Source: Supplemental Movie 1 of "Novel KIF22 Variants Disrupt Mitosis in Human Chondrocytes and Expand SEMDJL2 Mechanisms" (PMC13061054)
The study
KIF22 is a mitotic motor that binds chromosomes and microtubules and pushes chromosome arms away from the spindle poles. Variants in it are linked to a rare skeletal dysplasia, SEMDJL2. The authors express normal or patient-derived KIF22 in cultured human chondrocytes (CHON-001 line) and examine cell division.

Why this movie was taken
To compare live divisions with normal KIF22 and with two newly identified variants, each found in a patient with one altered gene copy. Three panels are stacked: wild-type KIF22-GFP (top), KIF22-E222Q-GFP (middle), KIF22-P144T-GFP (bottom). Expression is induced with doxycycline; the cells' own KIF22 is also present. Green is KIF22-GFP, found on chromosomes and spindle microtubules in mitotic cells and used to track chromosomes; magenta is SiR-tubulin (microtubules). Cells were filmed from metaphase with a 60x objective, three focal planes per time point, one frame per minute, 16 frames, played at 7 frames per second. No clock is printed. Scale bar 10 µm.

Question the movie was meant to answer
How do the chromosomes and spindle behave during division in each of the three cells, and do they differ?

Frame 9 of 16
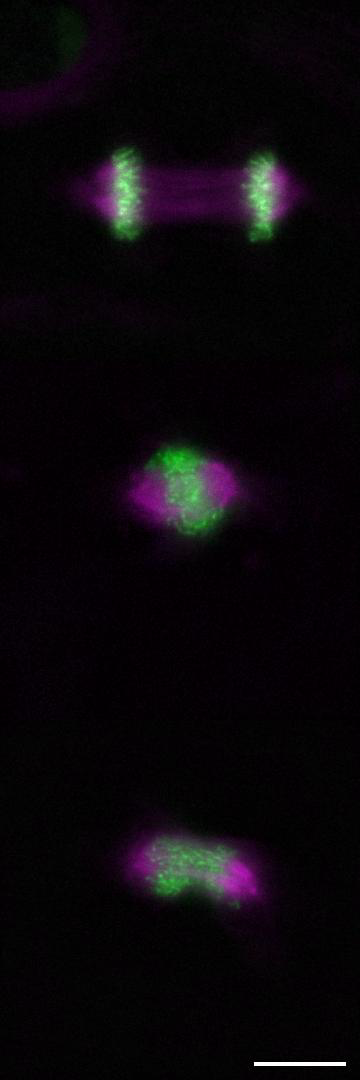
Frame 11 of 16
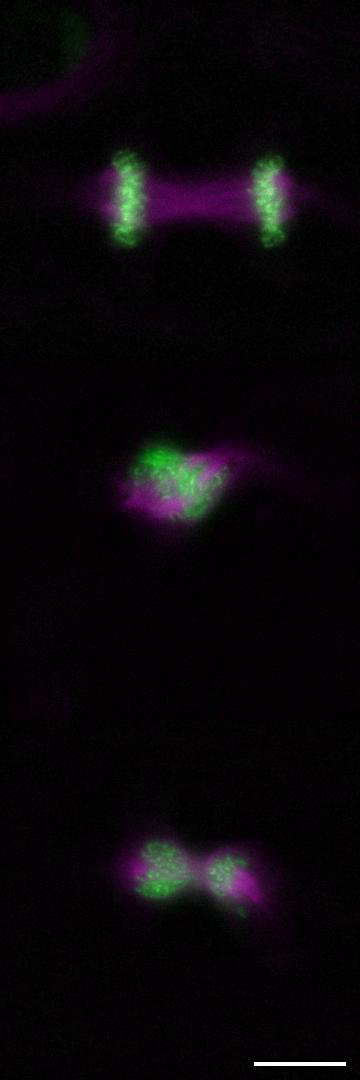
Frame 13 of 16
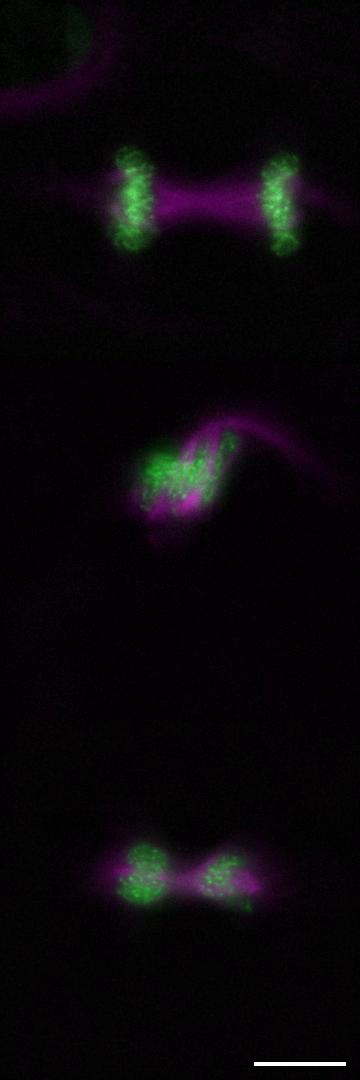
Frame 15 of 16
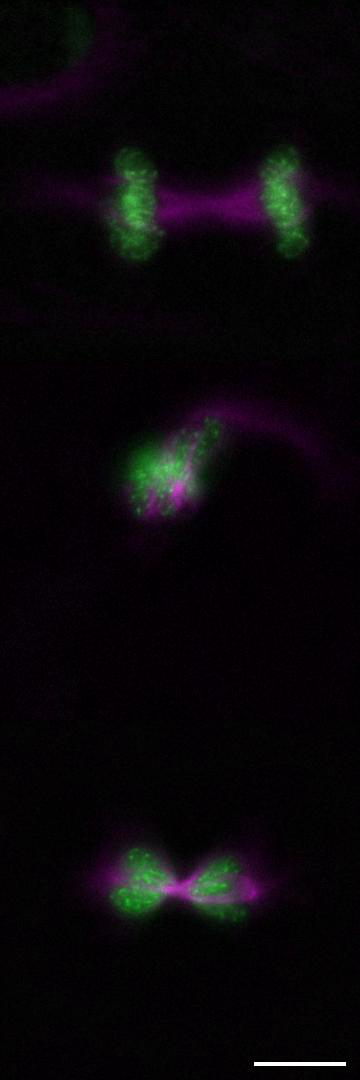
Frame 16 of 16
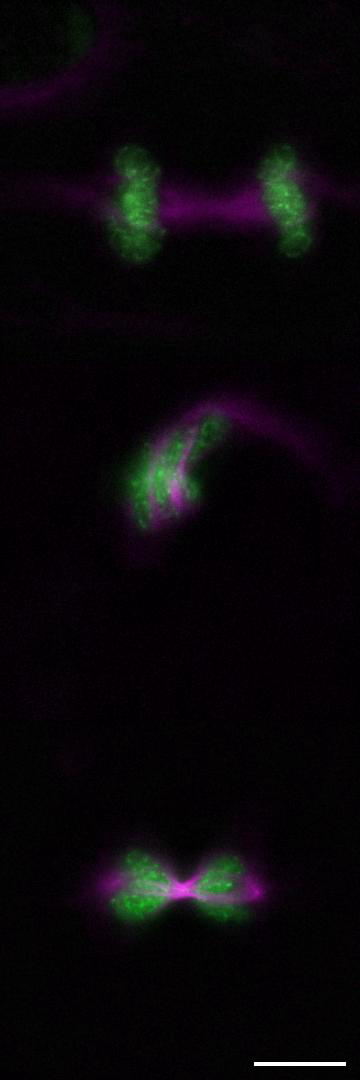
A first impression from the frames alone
P144T lobes become a bow-tie of cones with their points toward the midzone and notches toward the poles. Seen: by frames 14-16 each lobe is V-shaped, with chromatin flanking the polar tubulin and tapering into the waist. Wild-type sets stay plate-like, transverse to the spindle. Inference: chromatin may wrap around each half-spindle as a cone, with arms drawn toward microtubule plus ends or tethered at the midzone. A nucleus reforming around this shape would be notched or lobed. Established: abnormal daughter nuclear shape has been reported with earlier SEMDJL2 KIF22 variants in HeLa cells. This movie may show the geometry that produces it, although nuclear reformation is not seen.

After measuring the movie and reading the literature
Mutant chromosomes form a bow-tie as cells pinch
In one filmed cartilage cell making a disease form of the motor KIF22, the two chromosome sets stay close together and end as cones pointing at the pinch between the daughters; the closing furrow may mould them, but this was not tested.

What would settle the cause is missing: no membrane, kinetochore, arm or nuclear-envelope marker, and no block of the furrow. The one correlation I could test over the whole period was not significant. The shape itself is real.

In the single P144T cell the sets part by 7-8 µm, against 15-16 µm in wild type, and end as two cones pointing at each other across a thin tubulin waist. From frame 13 to 16 each tip advances from 1.3-1.6 to 2.9-3.5 µm ahead of its edges; wild type stays at or below 1.7 µm and remains about twice as wide as thick.

The first reader's account needs dividing. The left pole notch is deepest at frames 10-12, contains pole tubulin, and shallows as the cone sharpens. It is not specific: wild-type telophase plates also grow wings around the pole. A taper was already present at frames 11-12, before falling and rising again. In frames 14-16 microtubule bundles run from the waist into clefts in the chromatin.

I favour, at about even odds, two steps: poorly separated sets lie around the half-spindles, then a nearby furrow sharpens them. Late taper follows the narrowing waist (four frames, borderline), and the R49Q cell with control siRNA shows that 6-7 µm separation without a tight waist gives no cone. Against this, R49Q cells with endogenous KIF22 depleted (one filmed) form mild chevrons with a wide waist, and Figure 3A shows P144T chevrons before any obvious waist. Arms pushed toward plus ends could therefore make the basic shape, as the first reader suggested.

Repeats are limited. Neither other movie shows the full late two-cone form; R49Q with siRNA has transient chevrons and R149Q a cone on one side. The Figure 3A P144T cell at 10 min does show an X/bow-tie, which is the best second example.

The paper prints such shapes in Figures 3A and 4A but I found no description of them. Supplemental Figure 1 shows metaphase only. Thompson 2022 already reported close chromosome masses at furrowing and spindle-dependent lobed nuclei, and bending of sets around poles is known after Aurora A inhibition. This is a new case of a known kind. The possible link to the paper's unexplained mismatch, milder separation defect but worse nuclei in P144T than E222Q, is a hypothesis: the film stops before nuclei form.

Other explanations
1. Arms drawn toward microtubule plus ends or tethered at the midzone make the whole shape (about 35%). For: chevrons precede a tight waist in Figure 3A P144T, in R49Q + KIF22 siRNA, and partly in this cell; persistent KIF22 activity is the paper's model. Against: late sharpening coincides with waist closure; the R49Q + control siRNA cell stays short without a cone; no marker for arms or tethers.
2. Oblique or tilted plates (about 8%). For: three planes only, right lobe partly defocused. Against: both lobes mirror each other and pole tubulin fills the left notch.
3. Ordinary telophase reshaping (about 7%). For: WT develops pole-facing wings with an equal dip. Against: WT stays twice as wide as thick, with taper at most 1.7 µm.
4. Compression or display artefact: rejected for the outline, which persists in green alone for several frames; not fully excluded for the small clefts.

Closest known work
Nearest: PMC9302971 (Thompson 2022; opened in passages). Same motor, other variants, HeLa and RPE-1: recongression, small distance between chromosome masses at furrow ingression, cytokinesis failure, lobed nuclei, and nuclear defects that depend on the spindle. Left as new: the measured two-cone shape with pole notch in a P144T chondrocyte; I did not view that paper's figures or videos, which may show it.

PMC12669695 (EMBO J 2025; opened in passages): segregated chromosome sets bend around NuMA-rich poles after Aurora A inhibition, and nuclei are misshapen. Same pole-side bending; different cause, no furrow-pointing cones found.

PMC11233920 (Kawaue 2024; opened in passages): mouse chondrocytes, spindle morphology; no late-anaphase shape found.

PMC4350100 (abstract only): mislocalised microtubules at telophase give lobulated nuclei; resembles the clefts, different cause.

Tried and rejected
Solidity did not discriminate (about 0.9 in both P144T lobes and WT sets). Edge-based notch depth overlapped WT (0-0.65 µm); the dip measure also found a WT notch, so the notch is not specific. Taper against waist over frames 10-16 was not significant, nor against separation (left rho 0.18, right -0.46). My earlier statement that the R49Q + control siRNA cell separates well was wrong: it separates 6-7 µm. R149Q is one-sided, not a full repeat. First R49Q metrics were spoiled by a neighbour and were redone in a tighter crop. Literature searches found no description of the bow-tie.

